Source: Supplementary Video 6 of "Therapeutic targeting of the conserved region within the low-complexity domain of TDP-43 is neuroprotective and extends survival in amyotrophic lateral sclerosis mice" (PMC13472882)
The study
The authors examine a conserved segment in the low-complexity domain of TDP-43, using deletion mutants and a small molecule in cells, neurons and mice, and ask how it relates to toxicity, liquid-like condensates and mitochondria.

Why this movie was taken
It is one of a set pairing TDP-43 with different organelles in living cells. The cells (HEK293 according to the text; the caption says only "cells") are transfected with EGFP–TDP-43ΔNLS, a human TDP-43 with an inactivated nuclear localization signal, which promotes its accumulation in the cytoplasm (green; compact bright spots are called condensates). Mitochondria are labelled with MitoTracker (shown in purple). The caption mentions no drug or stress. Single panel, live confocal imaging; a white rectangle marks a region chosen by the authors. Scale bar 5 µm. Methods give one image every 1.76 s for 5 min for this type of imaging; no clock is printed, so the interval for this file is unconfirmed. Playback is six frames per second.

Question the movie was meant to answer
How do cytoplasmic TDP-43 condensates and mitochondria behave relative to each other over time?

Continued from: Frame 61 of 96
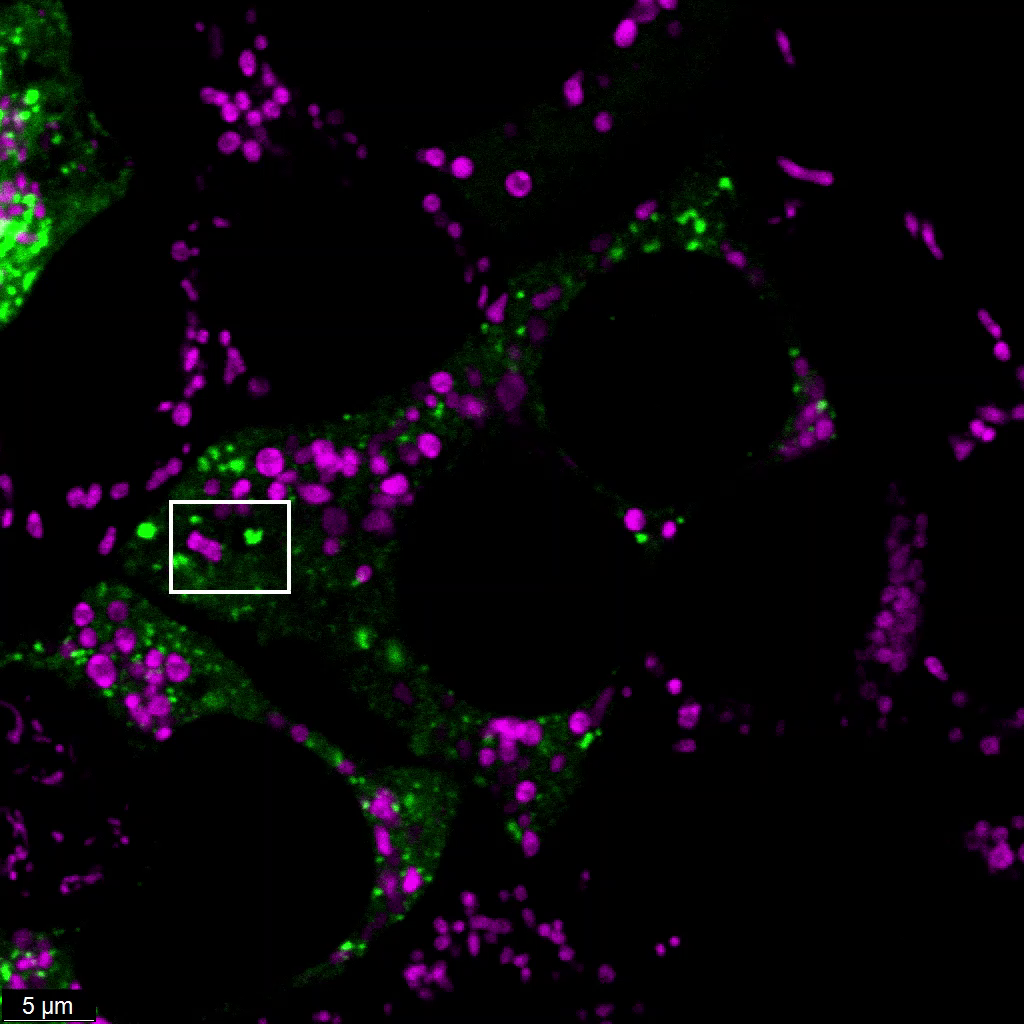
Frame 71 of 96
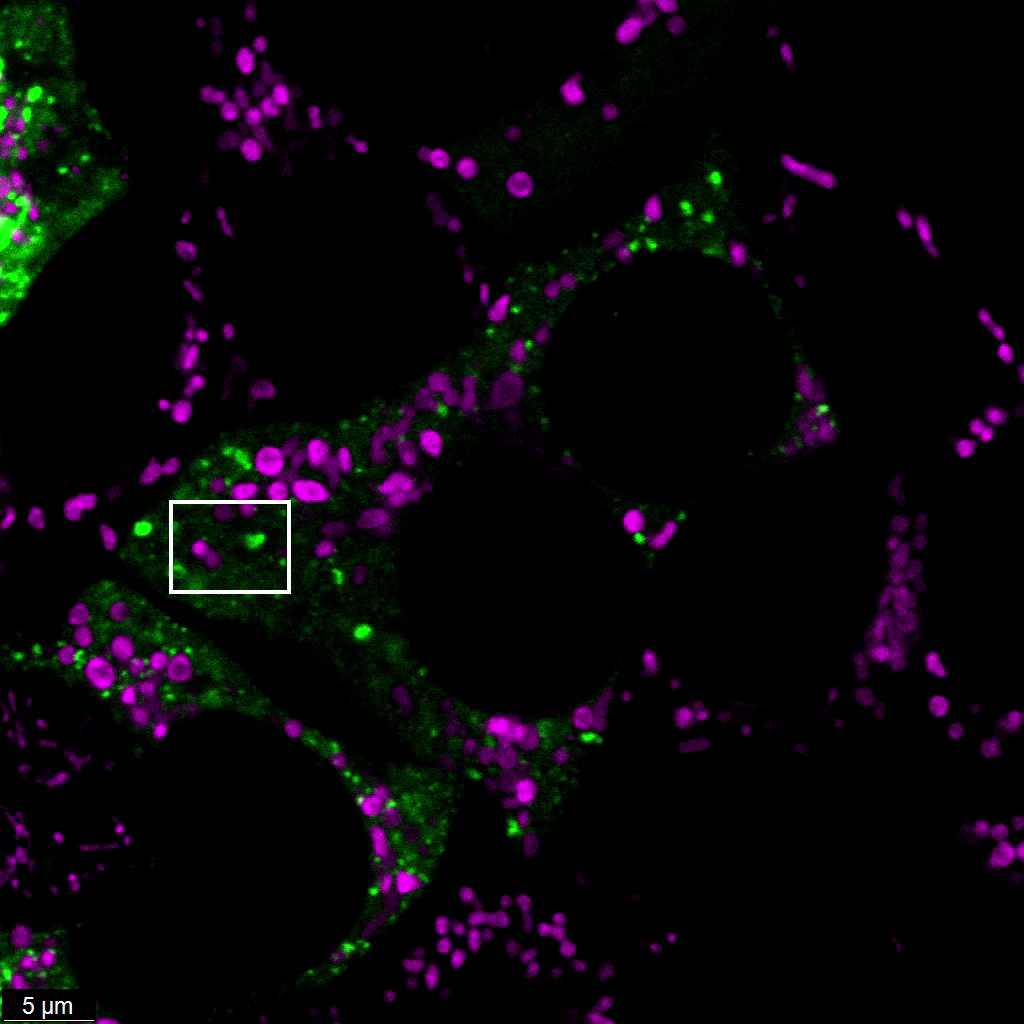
The boxed condensate and mitochondrion stay apart rather than rejoining, so nothing strong is pulling them back together: the gap holds at about 1.3–1.7 µm while TDP-43 changes from irregular to a more compact, elongated body. The mitochondrion keeps its two-lobed outline, but one lobe has dimmed by the end. That lobe probably tilted out of the section, since local loss of membrane potential is less likely and no division is visible. The small condensate on its other side sharpens and lies close for several frames, then fades.

The lower mitochondrion that had carried a condensate along also separates: their centres end about 1 µm apart, and the mitochondrion dims. Even shared movement therefore did not mark a stable tether. The thin-strip pair persists, and a second mitochondrion there elongates toward the same condensate.

Lower in the boxed cell, a diffuse TDP-43 patch becomes a bright compact body without a mitochondrion beside it as its neighbour fades, through condensation or movement in depth. The cluster above the other nucleus again resolves into separate bodies.

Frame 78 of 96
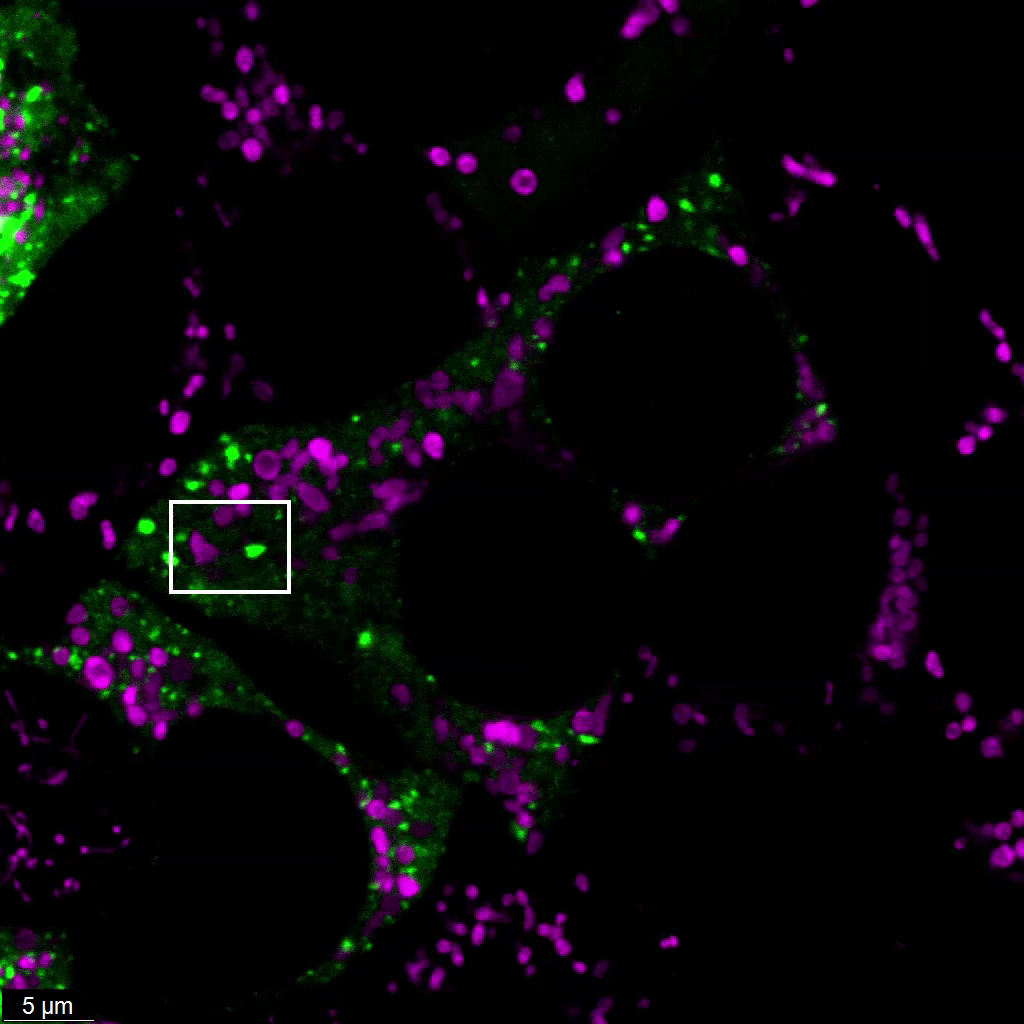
Several mitochondria abruptly lose MitoTracker signal while TDP-43 nearby stays bright. In the boxed cell, the swollen mitochondrion near the top falls to about half within roughly 5 s, its outline unchanged. In the neighbouring expressing cell, a ring-like mitochondrion loses about 80% in roughly 7 s, while a larger one close by stays bright. Bleaching should not pick out single organelles so suddenly, and a sphere leaving focus should shrink or blur. Depolarization is therefore probable, though a depth change is not excluded. In other cells, laser light on mitochondria loaded with a MitoTracker dye is enough to trigger it (PMC6009383), so TDP-43 need not be the cause.

The boxed mitochondrion first regains its dim lobe, so that earlier loss was probably tilt. It then becomes wedge-shaped and dims as a whole, perhaps by the same process. Its condensate is about 1.5 µm away, moves only slightly and stays angular, so touching TDP-43 is not needed at that moment.

On its other side, a TDP-43 patch sharpens into a condensate roughly 0.7 µm away. Near the top, TDP-43 reorganizes into an irregular body and leaves a wider gap from the swollen mitochondrion. The thin-strip condensate stays close to its first mitochondrion, which now looks smaller and dimmer.

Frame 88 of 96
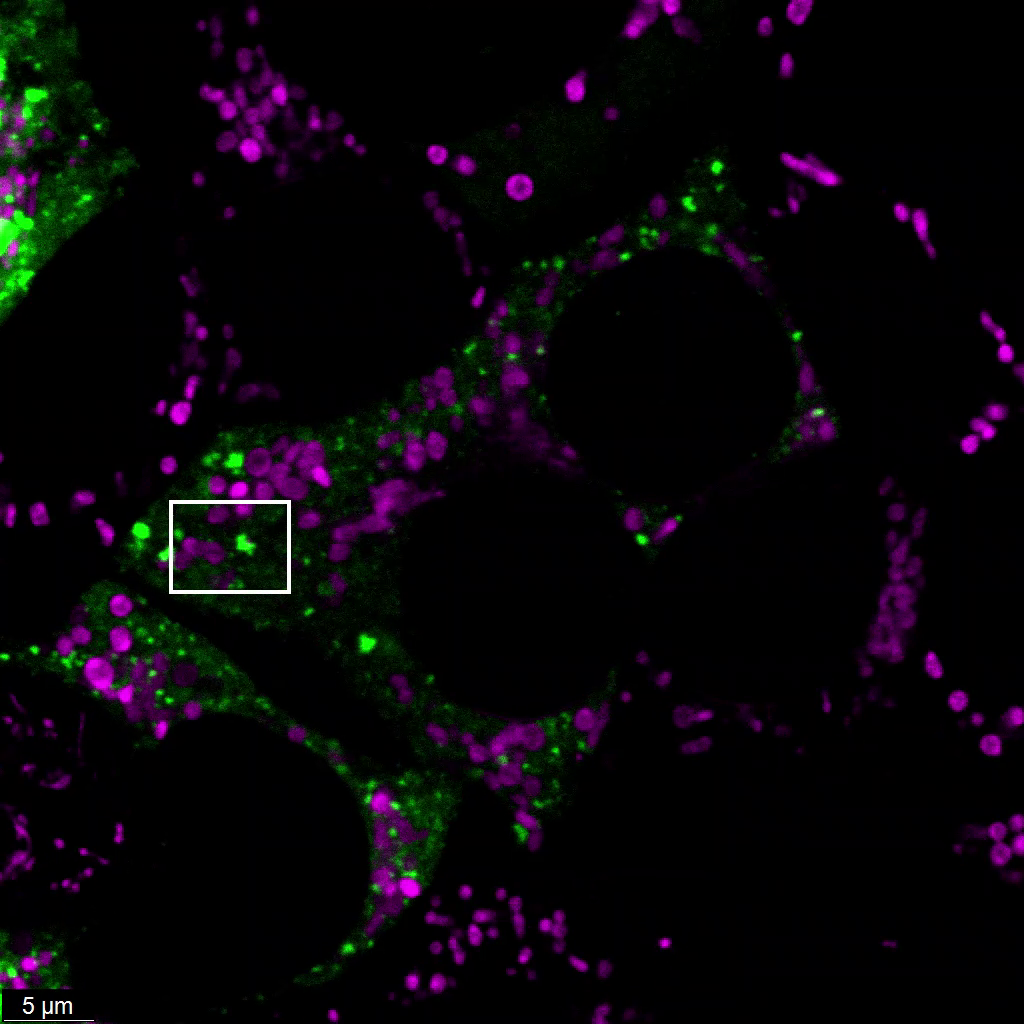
The boxed condensate and mitochondrion draw partway back together, so their separation was not final. The mitochondrion lengthens early from a wedge into a dim, lobed rod, which briefly brings its edge to about 0.9 µm; the gap reopens, then TDP-43 shifts about half a micrometre toward it and leaves roughly 0.7 µm. Without contact, this is still compatible with cytoplasmic jostling. The mitochondrion's other end comes to within about 0.2 µm of the small condensate at the cell's edge, while the boxed condensate becomes several-lobed. That could be rotation or clustering of smaller bodies, but it again shows no rounding.

The mitochondria that dimmed have not recovered: the boxed one, the swollen one near the top of this cell and the ring in the neighbouring cell all stay faint with recognisable outlines. A brief flicker of membrane potential is therefore unlikely; lasting depolarization or dye loss fits better.

The swollen mitochondrion and its neighbouring condensate re-approach early and remain nearly touching, so their wider gap was temporary. Repeated encounters probably reflect confinement, weak adhesion or both. The thin-strip condensate stays within about 0.2 µm of its first partner, whereas a large condensate lower in the boxed cell persists with no mitochondrion beside it.

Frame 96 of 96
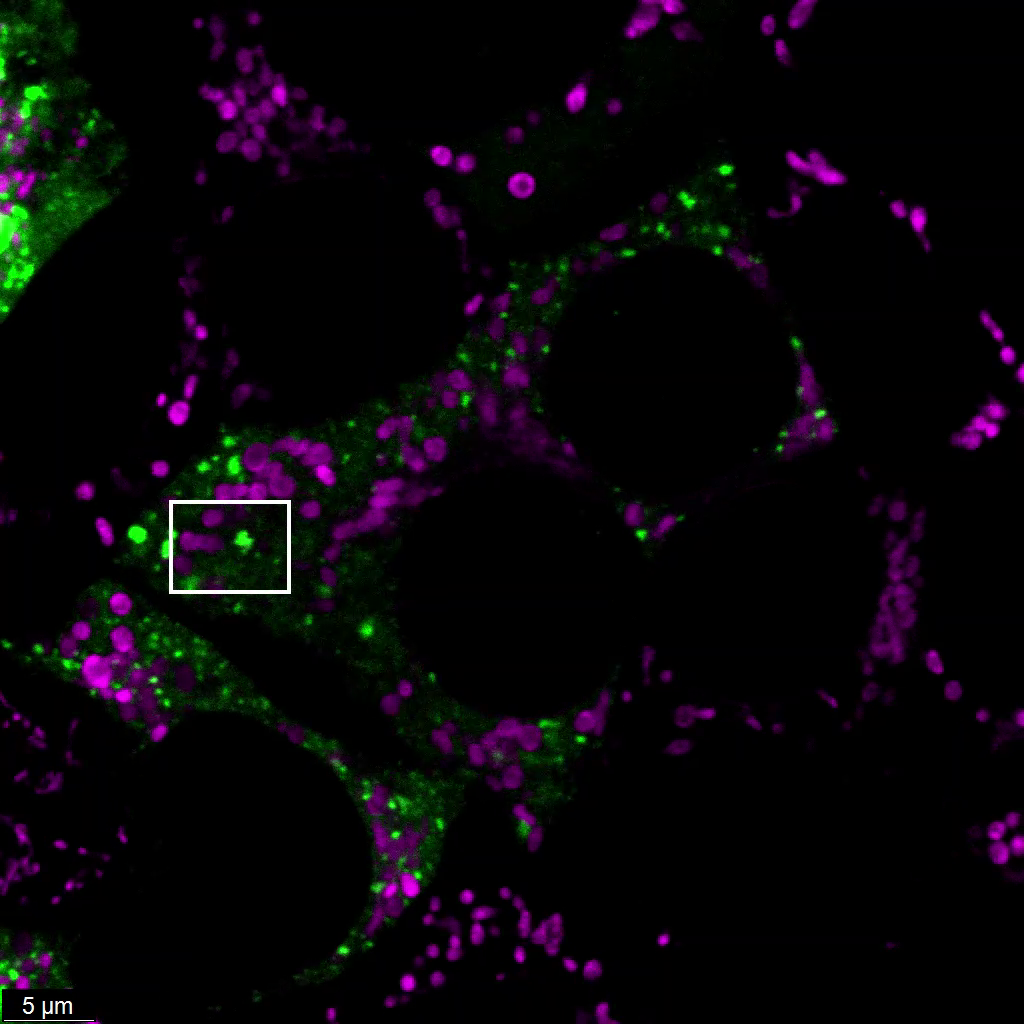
By the end, TDP-43 condensates and mitochondria still share crowded cytoplasm without settling into a common fate. The boxed condensate shifts only slightly and stays several-lobed, while the gap to its mitochondrion widens to about 1.4 µm and then falls back to about 0.7 µm as the mitochondrion straightens into a short rod pointing toward it. The partial return has therefore not become renewed contact. A round mitochondrial body becomes distinct just below the rod, but another organelle entering the section explains it as well as fission does.

The large condensate lower in this cell dims abruptly to a diffuse patch, then partly sharpens again within about 1 µm. That recovery favours movement in depth over dissolution, although rapid partial disassembly remains possible. Near the top, TDP-43 rearranges into separate bodies, one still next to the swollen mitochondrion; the thin-strip pair stays within about 0.4 µm. The mitochondria that lost MitoTracker signal remain faint.

Overall, contacts range from brief to nearly movie-long and are often reversible. This fits confinement with, at most, weak adhesion; the movie shows neither a specific tether nor contact-induced mitochondrial damage.

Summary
TDP-43 that cannot enter the nucleus accumulates in the cytoplasm, where its low-complexity domain is known to support condensation. Here a dilute pool coexists with mobile condensates among mostly round mitochondria. The 96 frames of the file hold 58 distinct images, the rest being repeats; at 1.76 s per image, an unconfirmed interval, the movie covers about 100 s.

The boxed condensate starts about 1.2 µm from a mitochondrion (frame 1, 0 s). They first meet around frames 13–16 (about 12–16 s), part slightly, and stay in apparent contact from about frame 23 (23 s) to 50 (51 s) while the mitochondrion bends and compacts. They separate between frames 51 and 61 (about 53–63 s) and are about 0.7 µm apart at frame 96 (about 100 s). Other condensates pair briefly, stay paired for most of the movie or stand alone. Clusters repeatedly rearrange without clear lasting fusion. Cytoskeletal forces, crowding and weak adhesion could together produce this behaviour, but movement through one optical section explains many apparent appearances and losses. In the second half, several mitochondria abruptly lose MitoTracker signal while nearby TDP-43 stays bright.

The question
Condensates and mitochondria move semi-independently and make variable, mostly reversible contacts. The boxed pair approaches (frames 1–23), stays together (23–50), separates (51–61) and only partly returns (86–96). The thin-strip pair stays within about 0.4 µm throughout, touching for most of the movie and slightly apart from about frame 76, whereas the large condensate lower in the boxed cell has no obvious mitochondrial partner in frames 71–96.

The movie answers the question partly. It shows dynamic proximity clearly, but confocal resolution and a single section cannot establish molecular contact, tethering or selective attraction. No comparison with randomized positions is available, and neither mitochondrial damage nor fission can be attributed to contact.

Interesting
1. Single mitochondria lose MitoTracker signal in sudden steps and stay dim: a swollen one in the arm of the boxed cell (frames 45–60), a ring in the neighbouring expressing cell (70–76, about 80% in 7 s), and the swollen and boxed mitochondria (73–81). Their outlines persist. The loss is clear; depolarization is probable, focus change less so. Signal in several groups without detectable TDP-43 also falls by about 20–35%, but gradually. Laser light with a MitoTracker dye can itself depolarize mitochondria (PMC6009383), and TDP-43 has been linked to the permeability transition pore (PMC7599077). Lower light, untransfected controls, TMRM with a potential-independent marker, and cyclosporin A would separate these.

2. One mitochondrion in a very weakly expressing cell above the boxed cell changes from a solid-looking body (frame 1) to a distinct ring, gradually from about frame 36, and it does not dim. It could be swelling with cleared matrix, curling into a doughnut or presenting a different section. The ring is clear; remodelling is uncertain. Volumetric imaging with matrix and outer-membrane markers, then correlative electron microscopy, would test it.

3. Mitochondria against the large nucleus of the boxed cell change from separate ovals (frame 45) to a dim, continuous ribbon roughly 5 µm long (frames 73–96). Fusion, close packing, or another layer entering the section could each produce it, and confidence in fusion is low. Photoactivating a matrix marker in one part and watching it spread would test continuity.

